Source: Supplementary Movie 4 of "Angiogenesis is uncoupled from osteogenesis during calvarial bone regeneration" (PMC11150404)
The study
The authors drill a small hole (about 500 µm) in the parietal skull bone of adult mice, mount a glass cranial window over it, and use intravital multiphoton microscopy in anaesthetised animals to follow blood vessels and new bone as the lesion heals.

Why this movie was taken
It is a real-time recording of blood flow in the early vascular plexus at the outer edge of the lesion, 7 days after injury, in a Flk1-GFP reporter mouse with no other treatment stated. Green: Flk1-GFP, endothelial cells (vessel lining). Red: TexasRed-dextran injected intravenously, labelling blood plasma in the vessel lumen; blood cells exclude the dye and appear as dark objects. Blue in this imaging set-up: second-harmonic signal from bone collagen. Single panel, 100 frames; no clock or scale bar visible in the frames supplied, frame interval not given. The stated field is 60x50 µm, but this does not match the frame's proportions, so scale is uncertain.

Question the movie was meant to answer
How does blood move, if at all, in the individual vessel segments of this young network?

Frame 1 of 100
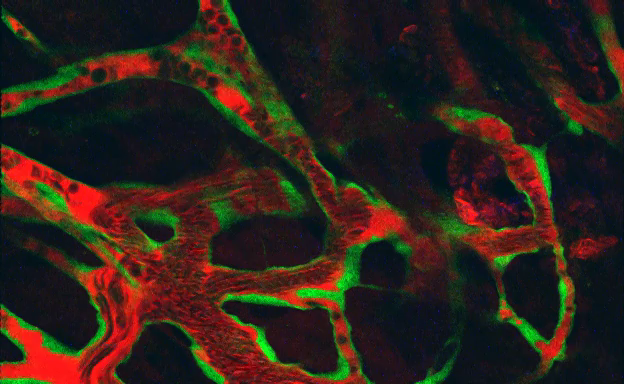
Seven days after drilling, endothelial cells at the lesion edge have built a dense, irregular plexus that is already open to the circulation: Flk1-GFP cells line the channels, and injected dextran fills lumens from broad confluences to thin connecting loops. Little collagen signal is visible, so this plane seems to hold vessels with scant fibrillar bone matrix. Such networks deliver oxygen and cells to repair tissue. In developing vascular beds elsewhere, flow-derived shear stress helps decide which segments enlarge and which are pruned, so the movie asks how blood moves through each segment.

Perfusion already looks uneven. In the upper branching vessel, and in the vessel entering the plexus in the close-up, blood cells appear as discrete, round dark bodies, so they are probably slow or stationary. In the central confluence and its broad branches, they are drawn into fine streaks, as expected when cells move during a laser scan. Long, curved dark bands in the channel below may be cells travelling along the scan or slow, deformed cells. Some segments hold almost cell-free plasma, perhaps because cells are distributed unequally at branch points or because flow is stagnant. One frame cannot give direction or confirm a stall; later frames must test whether the round cells stay put.

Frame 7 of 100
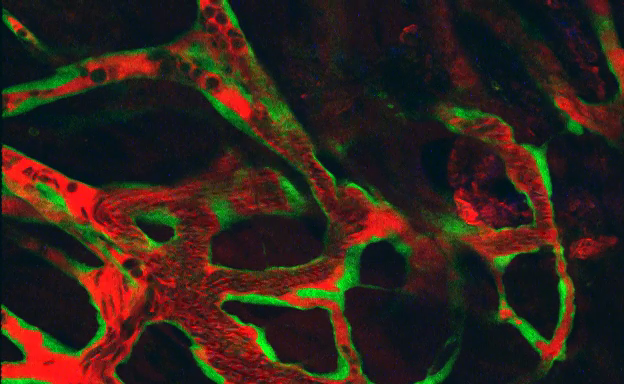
Blood is moving at very different speeds in neighbouring, connected segments, while the endothelial walls hold their shape. In the central confluence and its broad branches, the blood-cell streaks are redrawn in every frame, so red cells are replaced faster than the scan can follow. The long bands in the channel below also break up and re-form, with more cell-free plasma at times, which supports passing cells and uneven delivery at the junction. Flow direction in these fast vessels remains unresolved.

In the left arm of the upper branch, by contrast, one large round cell keeps its place while small, elongated cells beyond it creep away from the branch junction, by a little under half a red-cell width per frame. The arm is therefore sluggish rather than blocked, and its slow flow runs outward, away from the junction. A similar large round cell emerges at the confluence margin from frame 3 and stays through frame 7 beside rapidly changing blood. Its size and persistence suggest an adherent leukocyte, though without a leukocyte marker this is a guess. Unequal pressure drops and resistances across the irregular loops probably produce this patchwork.

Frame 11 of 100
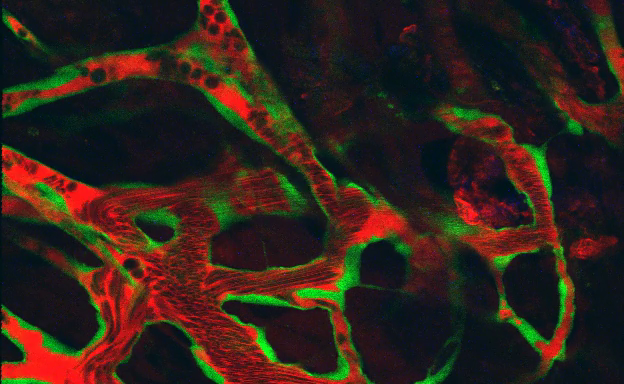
The network keeps its uneven flow pattern, with blood racing through some segments and barely moving in their neighbours. Red cells still redraw the confluence as fresh streaks in every frame. Beside the small endothelium-lined pillar, the streaming blood bends sharply past the mouth of a side vessel. That vessel retains a wedge of nearly cell-free plasma and a round cell that stays put while elongated cells near it shift. The fast stream therefore seems largely to bypass this branch, probably because little pressure difference drives blood through it.

In the channel below, red cells pass in changing lanes separated by plasma, consistent with laminar flow and fluctuating cell delivery. In the upper branch, large round cells stay in place while smaller ones rearrange, yet blood is streaked where the vessel narrows, as expected if the same flow speeds up there.

The retained body at the confluence margin is better read as two touching cells; they resist the adjacent flow, favouring adhesion or a sheltered pocket. Flow direction remains unresolved.

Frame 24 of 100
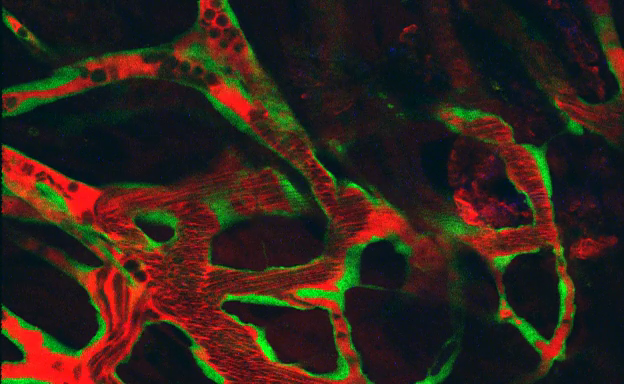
The plexus holds a steady division of flow: over this interval no segment visibly starts, stops or changes calibre. Red cells still stream through the confluence and around the endothelial pillar, whereas the plasma wedge at the mouth of the side vessel persists. Its round cell remains while elongated cells behind it change shape and position without clearing the segment, so cells there probably drift or jostle under a weak pressure difference.

The left arm of the upper branch is nearly at rest. Its large round cell, the plasma column on either side and the cells crowded at the branch junction keep their places, apart from slight shuffling of the junction cells, and the outward creep seen at the start has ceased. Just round the junction, cells at the far edge of the right limb's plasma pocket are exchanged in every frame, so stasis begins within a few cell widths of moving blood. The paired cells at the confluence margin also persist, strengthening the case for adhesion or shelter.

In the channel below, the lanes of red cells and plasma keep changing, so cell delivery fluctuates even though the route is stable. Flow direction in the fast vessels is still unresolved.

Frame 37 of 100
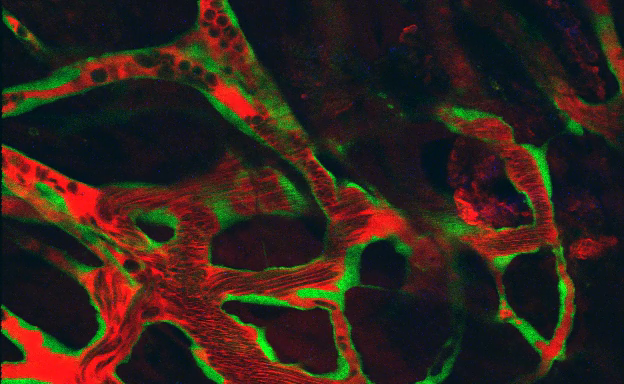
Cells are now advancing slowly into the left arm of the upper branch, which had been almost still. The front of crowded cells at the branch junction moves outward by about three red-cell widths into the plasma that separated it from the large round cell. That cell stays put, while a small cell beyond it resumes a slow drift in the same outward direction. A small rise in driving pressure is probably pushing blood from the junction into this arm.

At the confluence margin, one of the two sheltered cells may have been released. Both hold their place through frame 35. By frame 37 the upper one remains, but the lower one is no longer distinct, and a dark oval body lies nearby at the mouth of the channel below. The lower cell may have detached and been carried there, although a different passing cell could look the same. Release under shear would fit a weakly adherent leukocyte, though its identity remains a guess.

In that channel, red-cell lanes change from long bands to wavier, looped ones, probably reflecting variable entry and speed. The side vessel keeps its plasma wedge and jostling cells. Endothelial walls show no clear change in calibre.

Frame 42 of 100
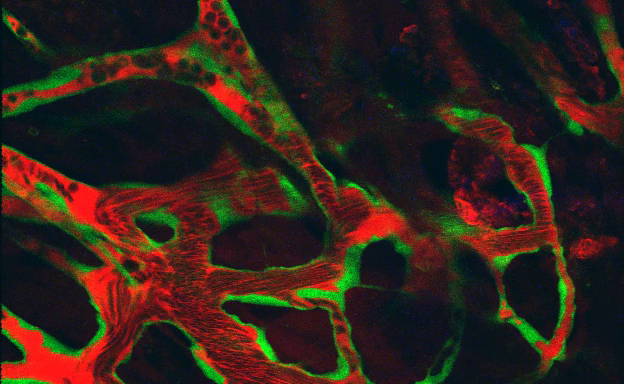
Blood in the left arm of the upper branch has crossed the plasma gap and reached the fixed large cell. Small cells from the branch junction cross the remaining plasma around frame 40 and lie against the large round cell in frames 41–42, so the outward flow continues even though this cell does not yield. The lumen still has room beside it, and cells can probably squeeze past.

The small lodged group at the confluence margin was not permanently lost. The upper cell stays put throughout, while a second dark body appears against it in frame 38, is indistinct in frame 39 and returns by frame 40. This weakens my earlier reading of release. A loosely held cell may shift in and out of the optical plane, or successive passing cells may pause behind the fixed one; the movie cannot separate these.

In the right limb of the upper branch, cells beyond the plasma pocket change between frames, so that limb exchanges cells faster than the left arm. At the mouth of the side vessel, the edge of the stream sometimes curls into the plasma wedge but never clears it, suggesting limited local exchange. Endothelial calibre looks unchanged.

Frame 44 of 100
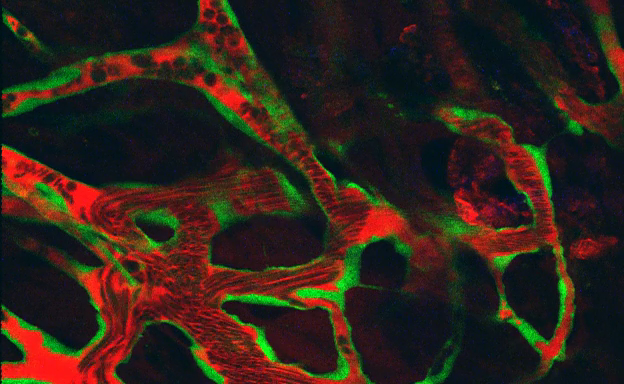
Flow through the left arm of the upper branch steps up. By frame 44 small cells differ from one frame to the next on both sides of the fixed large cell, where earlier cells crept by a fraction of their width. Cells evidently slip past the large cell, which narrows the lumen without closing it. In the right limb, cells advance into the far end of the plasma pocket, toward the branch junction, which fits supply to the left arm from this side.

Blood-cell delivery to the channel below the confluence fluctuates from frame to frame while the route stays open. Red cells pass as long bands beside plasma, then as shorter, separated bodies in frame 43, and by frame 44 as wavy lanes spread across more of the lumen. This probably reflects uneven entry of cells at the junction, since the endothelial walls keep their calibre. The lodged pair at the confluence margin stays in place beside this changing stream.

In the side vessel, the round cell stays put while elongated neighbours line up toward the mouth. In frame 44 a small dark body lies inside the plasma wedge, close to the bending stream. It may have drifted out of the branch or peeled off the stream.

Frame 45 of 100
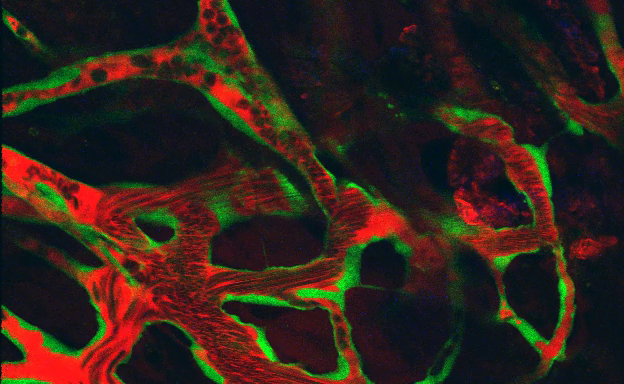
Blood in the side vessel begins to move as a body toward the confluence. The row of elongated cells has shifted forward along the vessel by roughly one to two cell widths, leaving clear plasma behind it, and the small body that lay beside the bending stream has left the plasma wedge. The resident round cell does not move with them, so it is held or wedged rather than merely drifting in slow blood. Cells also keep changing in the left arm of the upper branch, so two slow vessels have quickened at about the same time; a rise in the pressure difference across them could explain both, but the movie does not measure pressure.

Cell delivery to the channel below the confluence drops within one frame: the wavy lanes of red cells that had spread across the lumen give way to broad plasma with a few separate bands on each side. The endothelial walls keep their calibre and the confluence stays packed with streaked red cells, so the junction is probably passing plasma and cells to this branch in uneven proportions. In other microvessels, unequal partitioning of red cells at branch points makes haematocrit uneven (PMC6941945). The lodged pair, unmoved at the junction margin, might also deflect them, but that is a guess.

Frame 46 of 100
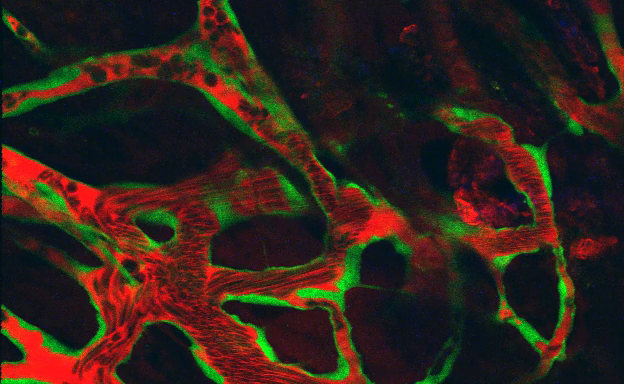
The row of cells in the side vessel takes a second step toward the confluence, in the same direction as in frame 45. It now extends close to the bending stream, with small bodies inside the plasma wedge and a longer stretch of clear plasma behind. Two steps the same way, with plasma following, mean that blood is draining outward through this vessel, past a resident round cell that still does not move. Cell identities cannot be followed one by one, but the rear of the row can.

Red cells return to the channel below the confluence within one frame, so its plasma-rich interval was brief. Crowded, wavy lanes now cross most of the lumen, and small rounded bodies sit farther along it. The lodged pair stays at the same place on the confluence margin throughout. That weakens my suggestion that it was deflecting cells, since a fixed obstacle alone would not explain such a rapid drop and recovery. Fluctuating cell supply and partitioning at the junction remain more likely, with no visible change in endothelial calibre.

The large round cell in the left arm of the upper branch stays in place while cells pass it.

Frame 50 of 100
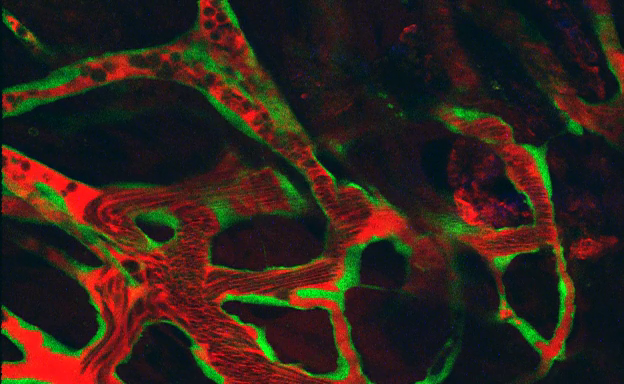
The side vessel has emptied most of its cells into the confluence, so blood does pass through it, in slugs rather than as a steady stream. The row that had been moving toward the mouth is largely gone by frame 47, leaving plasma and a few small bodies. The resident round cell stays put, and by frames 49–50 new cells, including a second round cell, appear deeper in the branch, so the vessel is being refilled from behind. Another recording of this plexus (Supplementary Movie 3) shows where from: the side vessel and the left arm of the upper branch meet at a node that also bears sprouts. Outward flow in the left arm probably supplies this drainage.

The upper branch fits this route. In its right limb, cells fill the plasma pocket by frames 47–50, advancing from the narrowing toward the branch junction, while small cells keep passing the fixed cell in the left arm.

At the endothelial pillar, fast blood still curves smoothly past the plasma wedge. The thin capillary below the confluence carries separate cells in frame 49 but mostly plasma in frame 50, consistent with intermittent cell entry. The lodged pair persists, and endothelial calibre looks unchanged.

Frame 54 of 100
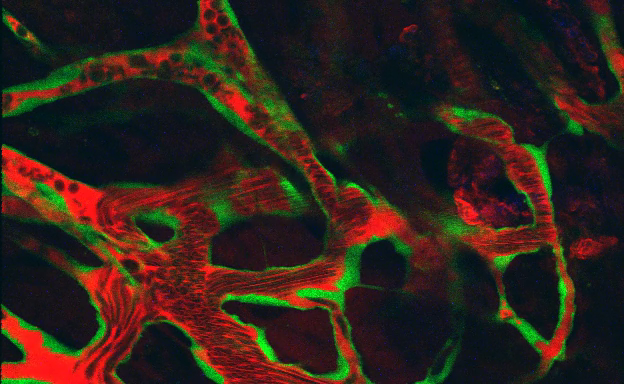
Blood in the side vessel keeps moving slowly toward the confluence. A second round cell, still deep in the vessel in frames 50–51, advances in frame 53 and lies beside the resident by frame 54, with smaller cells crowding behind. The resident holds its place, probably adherent or wedged, so arriving cells now have to pass it or queue. Small bodies ahead of them also edge into the plasma wedge. This repeats the outward movement that emptied the vessel around frame 47 and points to weak, intermittent net outflow.

In the upper branch, plasma reopens in the right limb behind cells that have moved up to the branch junction, and small cells still change places around the fixed cell in the left arm. The slow route from right limb to left arm therefore remains open.

The channel below the confluence has another brief lapse in delivery. In frames 52–53 red cells hug its confluence side, leaving broad plasma along the opposite wall, then wavy lanes refill it in frame 54. Cells therefore seem to enter mainly from the fast stream, leaving plasma behind the endothelial strand. The thin capillary again alternates between plasma and elongated cells, without visible calibre change.

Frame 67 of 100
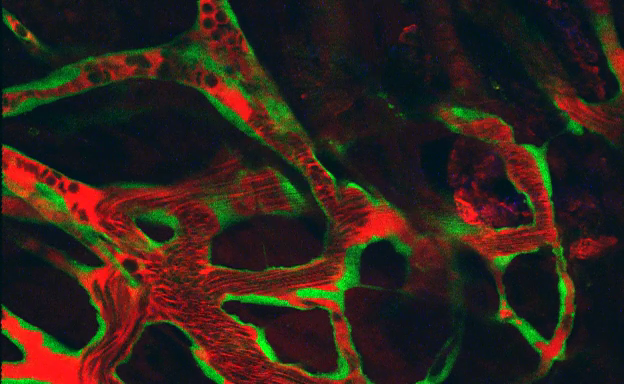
Cells in the side vessel begin to queue behind the resident round cell. A second round cell lies beside the resident in most frames from 57 to 65, partly hidden by slanted cells in frames 56 and 66–67, while elongated cells collect behind. Small bodies occupy the plasma wedge in changing positions, as expected if single cells pass the resident and leave, although some could come off the stream. No reversal can be made out, so slow outflow hindered by a partial obstruction explains this better than oscillation; speed and direction are not resolved here.

The left arm of the upper branch carries cells past its fixed cell throughout, but the change between frames lessens toward frame 67, so this bout of faster flow is fading. In the thin capillary, one cell lingers midway in frames 59–63 and then creeps along it, so flow there also slackens for a while.

The fast confluence never slows visibly. The channel below is cell-poor in frames 56–60 and well filled in frame 61, then keeps changing. The upper lodged cell withstands all this, favouring adhesion, and endothelial calibre looks unchanged.

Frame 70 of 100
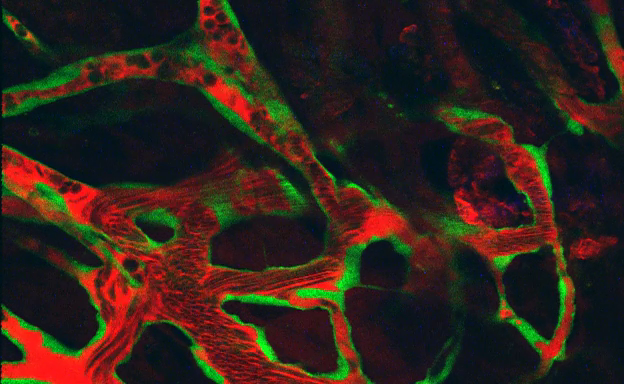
Red-cell delivery to the channel below the confluence falls again, while the fast stream beside it stays packed with cells. The crowded lanes of frame 67 thin to a few bands around plasma in frame 68, and plasma fills much of the entrance in frame 69. By frame 70 short, looped cells lie there and long bands run farther along, but the entrance is still less filled than in frame 67. It is therefore intermittently cell-poor without closing, and the endothelial walls keep their calibre. Uneven partitioning at the junction still explains this best. The upper lodged cell stays put throughout, with its smaller companion beside it.

In the left arm of the upper branch, exchange is weakening: the packed cells between the junction and the fixed large cell change less between frames, so the bout of faster flow appears to be ending. The right limb still exchanges cells beyond its plasma pocket.

In the side vessel, small bodies clear from the plasma wedge by frame 68. The resident round cell barely moves as its neighbours rearrange, and by frame 70 curved streaks from the fast stream reach into the wedge. The stream probably exchanges cells with this pocket at its edge.

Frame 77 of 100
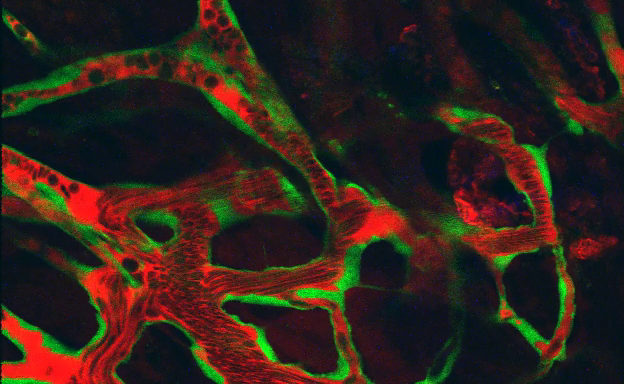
The left arm of the upper branch returns to slow flow, while fast blood still fills the confluence. Over these frames the cells packed between the branch junction and the fixed large cell settle almost to rest, and beyond it small cells can again be followed from frame to frame as they creep outward, in the same direction as at the start. The plasma gap that once separated junction and fixed cell has not returned: this bout of flow has left cells parked there, which probably adds resistance.

In the side vessel, rounded cells lie just behind a nearly clear plasma wedge by frame 77, with elongated cells stacked deeper behind the resident. The stack is growing, as expected if cells arrive a little faster than they can pass the obstruction.

In the channel below, a long band of red cells sweeps past the lodged cell in frame 71, then cells keep mainly to the confluence side in frame 72. Plasma dominates the entrance through frame 75, separate bands return in frame 76 and wavy lanes refill it by frame 77. Uneven partitioning at the junction explains this better than vessel narrowing, as the endothelial walls hold their calibre. The upper lodged cell stays fixed throughout.

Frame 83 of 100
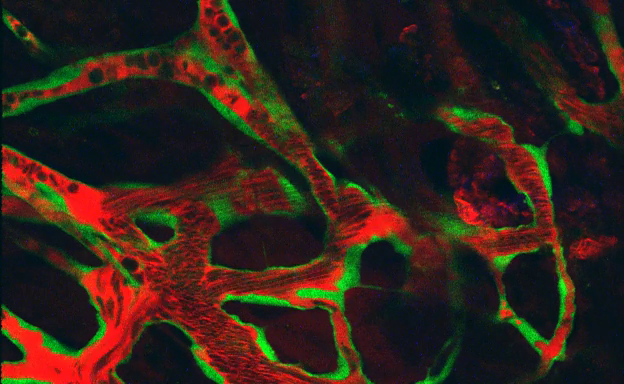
By frame 83, cell-poor plasma enters the channel below while short, separate bodies replace smooth streaks at the pillar bend, yet the main fast stream stays packed with streaked red cells. In the channel below, wavy lanes break up in frame 78, plasma widens in frame 79, lanes partly refill it in frames 80–82, and then plasma runs along the confluence side, leaving short, looped cells toward the opposite wall. The fast-stream side can therefore supply plasma as well as cells, unlike in frames 52–53. Beside the endothelial pillar, blood that had been curling past the plasma wedge now shows separate short bodies in plasma, suggesting slower or differently ordered cells there. A shared flow fluctuation could explain both changes, but one frame cannot rule out coincidence.

In the left arm of the upper branch, small cells beyond the fixed large cell keep creeping outward from the junction, but those packed behind it are almost still, so little blood now gets past. The right limb exchanges cells faster, and small cells enter its plasma pocket.

The upper lodged cell and the side vessel's resident hold their places, with a dense stack of cells behind the resident. Endothelial walls keep their calibre.

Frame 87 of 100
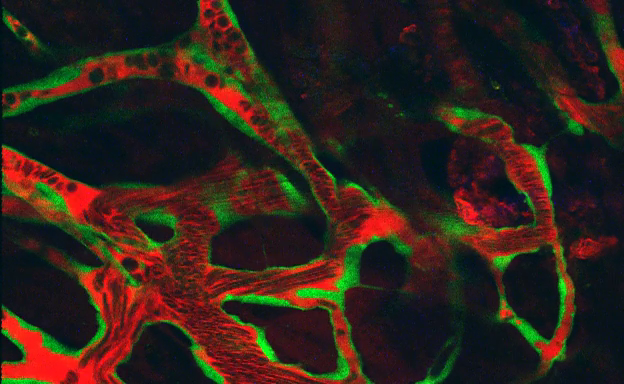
Delivery to the two slow paths beside the confluence now varies independently, which weakens my suggestion in frame 83 of a shared flow fluctuation. Blood at the endothelial pillar regains smooth, curved streaks by frame 84, while the channel below is mostly plasma-rich, above all in frame 86. In frame 87 the pattern reverses: crowded lanes refill the channel, but short, separate bodies reappear at the bend. Local partitioning of cells at each junction explains this better than a rise and fall in flow common to both.

In the upper branch, both large round cells hold their places, one in the left arm and one beside the plasma pocket of the right limb. The right-limb cell has kept this position since the start of the recording while small cells were replaced around it, so it is retained rather than pausing. Small cells line up beyond it in the pocket. In the left arm, the last outward creep of small cells dies away by frame 87.

The side vessel's resident and the lodged cell at the confluence margin also stay put. Small bodies enter the side vessel's plasma wedge in frames 84–86 and clear by frame 87. Endothelial calibre looks unchanged.

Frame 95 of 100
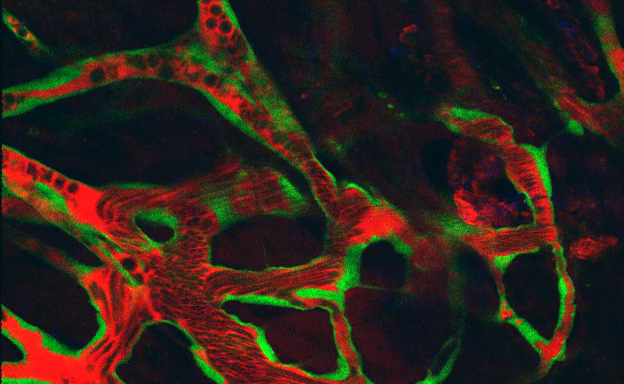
The left arm of the upper branch has come almost to rest again. From frame 88 its large round cell, the plasma beyond it and the cells packed behind it barely change, although the right limb just round the junction still exchanges small cells in every frame. Lumen that remains open and wide can therefore lose its flow within a few cell widths of moving blood, probably because little pressure difference remains across it. The large round cell beside the right limb's plasma pocket keeps its long-held place while small cells largely fill that pocket. In the arm entering the junction from the tissue above, large round cells packed together creep toward the junction.

Red-cell supply keeps fluctuating beside the confluence, which stays filled with fast-streaked blood. At the bend around the endothelial pillar, short bodies persist in frame 88, smooth curves return by frame 90, a grainier pattern appears in frame 91, and long hairpin streaks sweep round it in frames 94–95. The channel below thins to a few bands in frames 89–90, refills in frames 92–93 and is partly plasma again by frame 95. The two paths still vary without relation to each other, supporting local partitioning of cells at each junction.

The side vessel's resident and the upper lodged cell stay put. No vessel changes calibre.

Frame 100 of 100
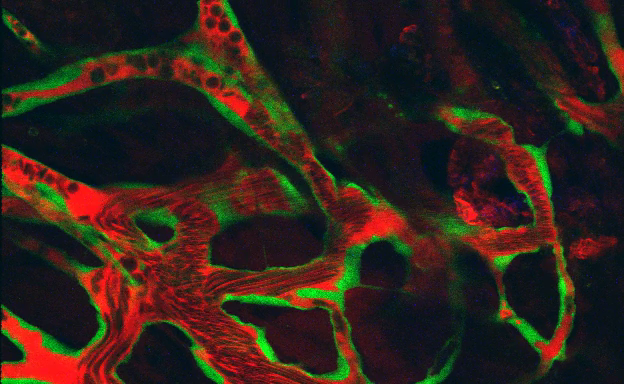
The young plexus ends the recording with fast through-routes, slow paths with fluctuating cell supply, and an upper-branch left arm that is open but almost still. Red cells still streak through the confluence. The channel below it is plasma-rich in frames 97–98, then refills to wavy lanes across about half its lumen by frame 100. The side vessel keeps its plasma wedge and its resident round cell, with a stack of elongated cells behind; more cells wait there than at the start.

In the upper branch, the large round cells of both limbs end where they began, and plasma re-expands just beyond the right-limb cell. Retention of these cells through a passing bout of faster flow favours adhesion or wedging. The lodged cell at the confluence margin also remains, though fainter in frame 100, perhaps slightly out of focus.

Endothelial walls keep their calibre, so flow changed without visible vessel narrowing; pressure differences, resident cells and junction partitioning probably set the pattern. If it lasts, low shear could favour pruning of slow segments: in developing mouse retina, endothelial cells migrate from low-flow into high-flow segments (PMC4401640). This movie shows no remodelling.

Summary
Seven days after injury, endothelial cells at the lesion edge have built an open, irregular plexus that shares blood unequally. Red cells stream through the confluence and its broad branches in every frame. The left arm of the upper branch changes state: cells creep outward from the branch junction (frames 1–8), it nearly stops (9–28), cells advance along it (28–42), it exchanges cells quickly past a fixed large cell (about 44–69), then it creeps (70–87) and nearly stops again (88–100). During this bout the side vessel empties its cells into the confluence (44–47) and refills from behind (49–54); later, cells stack behind its fixed round cell. The two vessels meet at a node seen in Supplementary Movie 3, so they probably form one slow route. The channel below the confluence switches between crowded lanes and plasma, without relation to filling at the endothelial pillar, favouring local cell partitioning. Endothelial walls keep their calibre, so narrowing does not explain these changes. Absolute times are unknown because no frame interval is given.

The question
Blood moves in most segments, but very unequally and, in slow ones, intermittently. The confluence and broad branches carry fast blood throughout. The channel below is perfused with fluctuating red-cell content. In the slow route, net direction can be seen: right limb of the upper branch to the junction, outward along the left arm, and out of the side vessel into the confluence. This rests on drifting cells in frames 1–8, 28–54 and 70–87; no reversal was resolved. The left arm comes closest to arrest (9–28 and 88–100). Direction in fast vessels is less certain. Cells look stretched along the channel but shortened in the confluence, so they probably move in opposite senses relative to the slow scan; such distortion is known in scanned blood (PMC6048163). Absolute speed is unresolved. The round red cells look far too large for a 60 µm field, so the stated scale is unlikely to apply.

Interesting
1. Large round cells in both limbs of the upper branch stay put in every frame, as does one at the confluence margin from about frame 3. The left-arm and margin cells are about 1.4 times as wide as round red cells, so adherent or wedged leukocytes are plausible. The side vessel's resident is equally fixed but only red-cell sized. Retention is well supported, identity is not. Leukocyte labelling with adhesion-blocking antibodies would test this.

2. A bout of flow came and went in open vessels of constant calibre, and left cells parked where there had been plasma. Resident cells and small pressure changes may therefore decide which young segments are perfused. I am confident of the bout, not of its cause. Longer recording with arterial pressure, and release of the fixed cells, could test it.

3. The vessel beside the far wall of the lower channel is nearly cell-free but not sealed: single cells enter it, as in frames 4–8. In Supplementary Movie 3, one of its arms continues into a blind-ended sprout packed with almost motionless cells. Plasma there may be poorly exchanged; dextran photobleaching recovery would measure this, and re-imaging over days would show whether such segments connect or are pruned.

